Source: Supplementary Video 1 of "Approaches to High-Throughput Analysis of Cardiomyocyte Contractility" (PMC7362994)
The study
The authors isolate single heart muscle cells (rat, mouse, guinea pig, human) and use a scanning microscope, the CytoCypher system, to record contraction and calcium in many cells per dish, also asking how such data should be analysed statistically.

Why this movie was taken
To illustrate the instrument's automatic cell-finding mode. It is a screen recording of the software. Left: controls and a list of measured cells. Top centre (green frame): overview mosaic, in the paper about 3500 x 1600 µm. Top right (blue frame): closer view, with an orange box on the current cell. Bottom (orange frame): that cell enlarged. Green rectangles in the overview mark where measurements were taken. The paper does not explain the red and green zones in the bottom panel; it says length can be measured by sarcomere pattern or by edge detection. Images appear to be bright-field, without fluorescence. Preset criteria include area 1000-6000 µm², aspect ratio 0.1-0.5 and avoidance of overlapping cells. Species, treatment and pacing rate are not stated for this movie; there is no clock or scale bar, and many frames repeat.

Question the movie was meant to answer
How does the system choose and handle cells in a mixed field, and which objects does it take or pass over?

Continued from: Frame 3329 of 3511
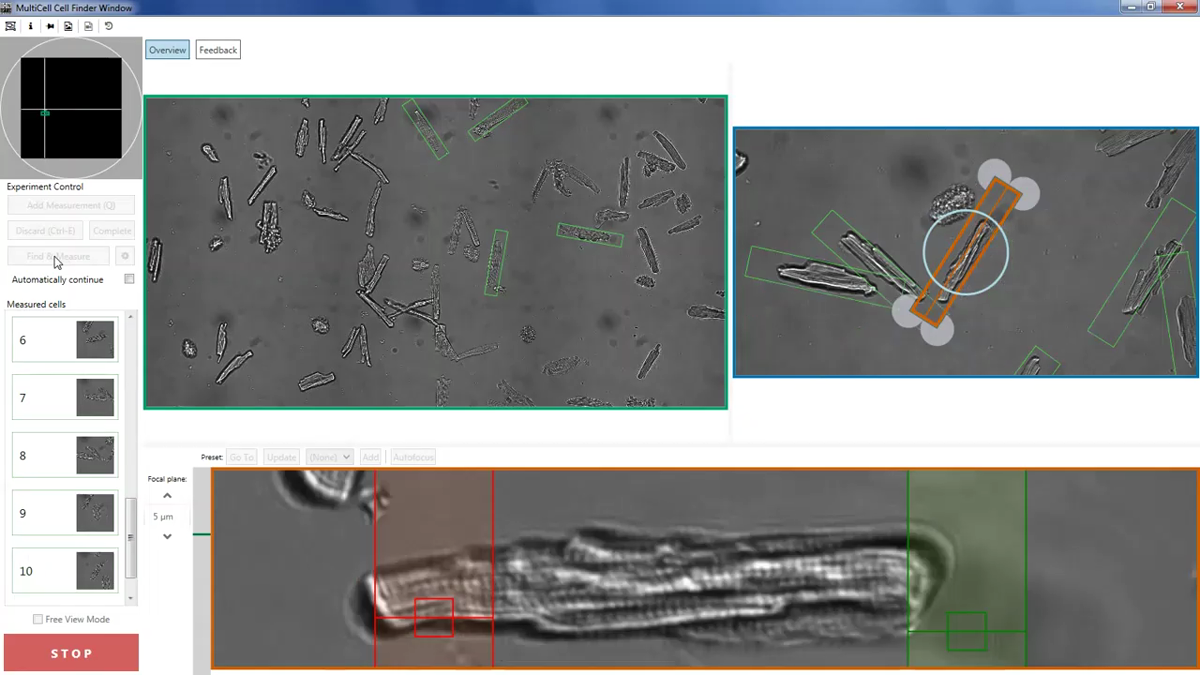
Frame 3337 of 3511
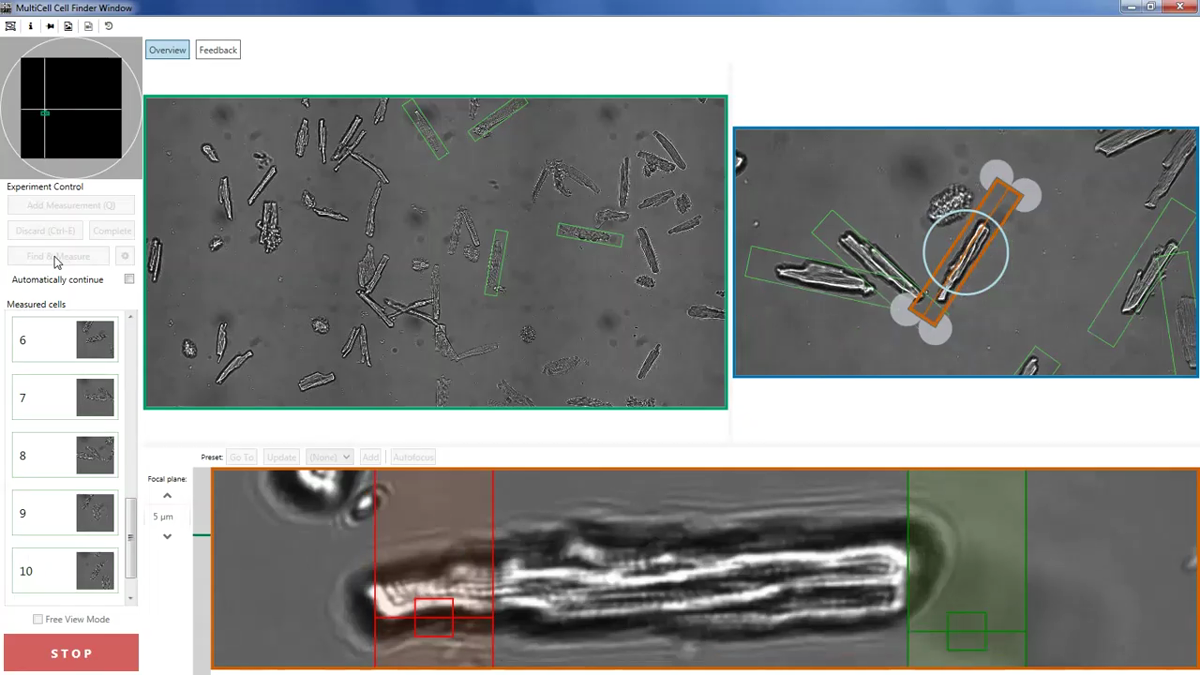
The slender rod's clear banding has now largely faded into bright lengthwise lines and dark borders, with faint traces left at the end near its neighbour and in a short upper bundle. Surrounding cells gain the same heavy borders together, so this is a change of focus, not myofibril disarray or shortening. The bright bundles seem to pull back from the far tip for the same reason.

The upper bundle starts at a shoulder partway along the rod, perhaps a lateral step where a neighbour once attached. Medium still separates the rod from its neighbour's tip, so mechanical loading is unlikely. The zones have not moved and the list stays at ten, so measurement has not begun, and I see no beat in these few frames.

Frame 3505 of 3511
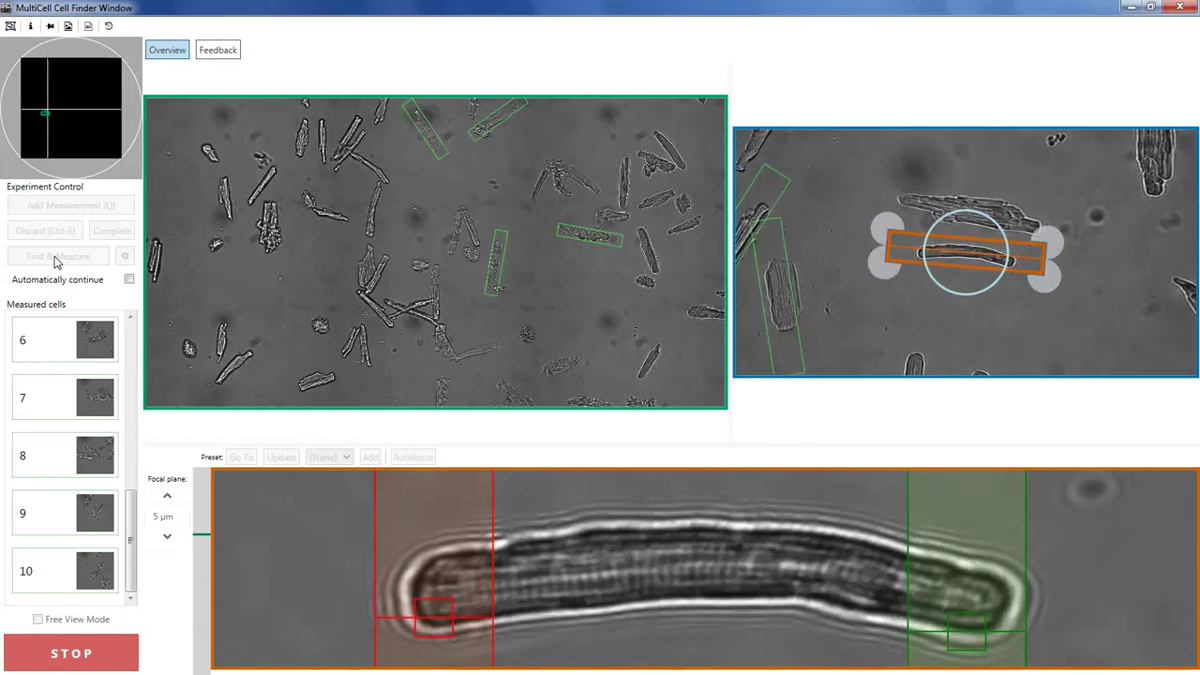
The slender rod proves to have kept its sarcomeres in good order, yet the search leaves it unmeasured. Cross-striations return along most of its bundles once focus sharpens, and its tips stay put, so focus explains their fading. It shows no beat while held in sharp focus, but the measured cells beside it are also still in those frames, so this does not show that it fails to respond. With the list still ending at ten, aligned Z-discs again did not secure measurement; no reason is shown.

The new candidate is a gently curved, smooth-sided rod with rounded ends, separated by medium from a broader, ragged neighbour, so it probably shortens unloaded. As focus improves, fine striations emerge through its middle bundles and into the bend, suggesting that it curves without losing sarcomere register there. Fringes still obscure its tips. Because the cell bows, straight-line length could mix shortening with changing curvature.

The zones overlap both tips but have not moved since the tenth cell, so this does not show that measurement has begun. Its ends hold steady in the last sharp frames, which cover less than one beat interval, so whether it beats is still open.

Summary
Each isolated cardiomyocyte must shorten alone. In other work, calcium drives myosin to pull on actin, and removing the calcium lets sarcomeres lengthen. There is no clock, so times are frame numbers. At frame 1, separate rods lay among touching cells and granular, probably hypercontracted ones. The finder boxed candidates, aligned the box to each long axis and swept focus, repeatedly revealing cross-striations and so aligned Z-discs. Ten cells were measured, with entries opening near frames 163, 425, 1015, 1289, 1735, 2167, 2413, 2665, 2923 and 3175, each lasting about 160 frames. Tracking zones generally reached a cell's ends as its entry opened. Most measured cells visibly beat: both ends moved inward and returned, often about every 30 frames and together with other rods, probably under shared pacing. Sampled shortening ranged from a few tenths of a percent (ninth cell) to about 2.6% (fourth cell, 1339), and true peaks may be larger. The sixth cell and its neighbours were still in every frame sampled. The seventh contracted once, out of step (2551). Granular masses did not visibly shorten. Eight boxed cells were left unmeasured, and at 3505 a curved rod was still pending.

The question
This movie answers the question partly. It shows the handling clearly: box, align, refocus, place zones near the two ends, record and list (frames 1153, 1289, 2561). Most measured cells were separate, striated rods, but ragged outlines (1289, 3329), a knob (2561) and even a granular partner (425) were accepted. Two close neighbours were treated separately (2577). A tangled rod was boxed, left, and later seen to beat (1561, 1849), which fits the overlap preset. A lumpy cell that did not move while a nearby rod beat was also left (1339, 1537), which fits a missing pacing response. However, a bent rod that shortened by about 4% (679) and a compact one that shortened by about 1.7% (2059) were left too, so order and contraction were not sufficient. No reason for rejection is shown; outline, curvature and signal quality remain possible.

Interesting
1. Sarcomere order ended abruptly at granular or crumpled material (425, 2561). Beside the granular mass the living rod beat while the mass stayed still, so the tracked edges caught only about a third of its shortening (439). A survivor may have sealed its gap junctions against a dying partner, or damage stayed local within one cell. The stillness is clear; the cause is not. Membrane dye, calcium imaging and connexin-43 and N-cadherin staining could separate these.

2. The seventh cell's contraction appeared first at its tapered end and middle, then at its knob end, while neighbours stayed still (2551-2557). It was probably a spontaneous calcium wave, as seen in calcium-loaded rat myocytes (PMC5852542). I am fairly confident of the movement, but no calcium signal is shown. Calcium imaging with pacing switched off would test this.

3. Myofibril bundles ended at different steps (2161, 2329), probably former intercalated discs. Equal fractional shortening would then give different absolute shortening at each tip. I am fairly confident of the steps, but not of their mechanics. Tracking every tip and local sarcomere length during pacing would test this.

4. Contracting, well-striated cells were passed over (679, 2059), while one with very weak shortening was measured (2959). Selection may therefore depend on outline or signal more than on contraction. Logging rejection reasons and pacing the rejected cells would reveal any selection bias.

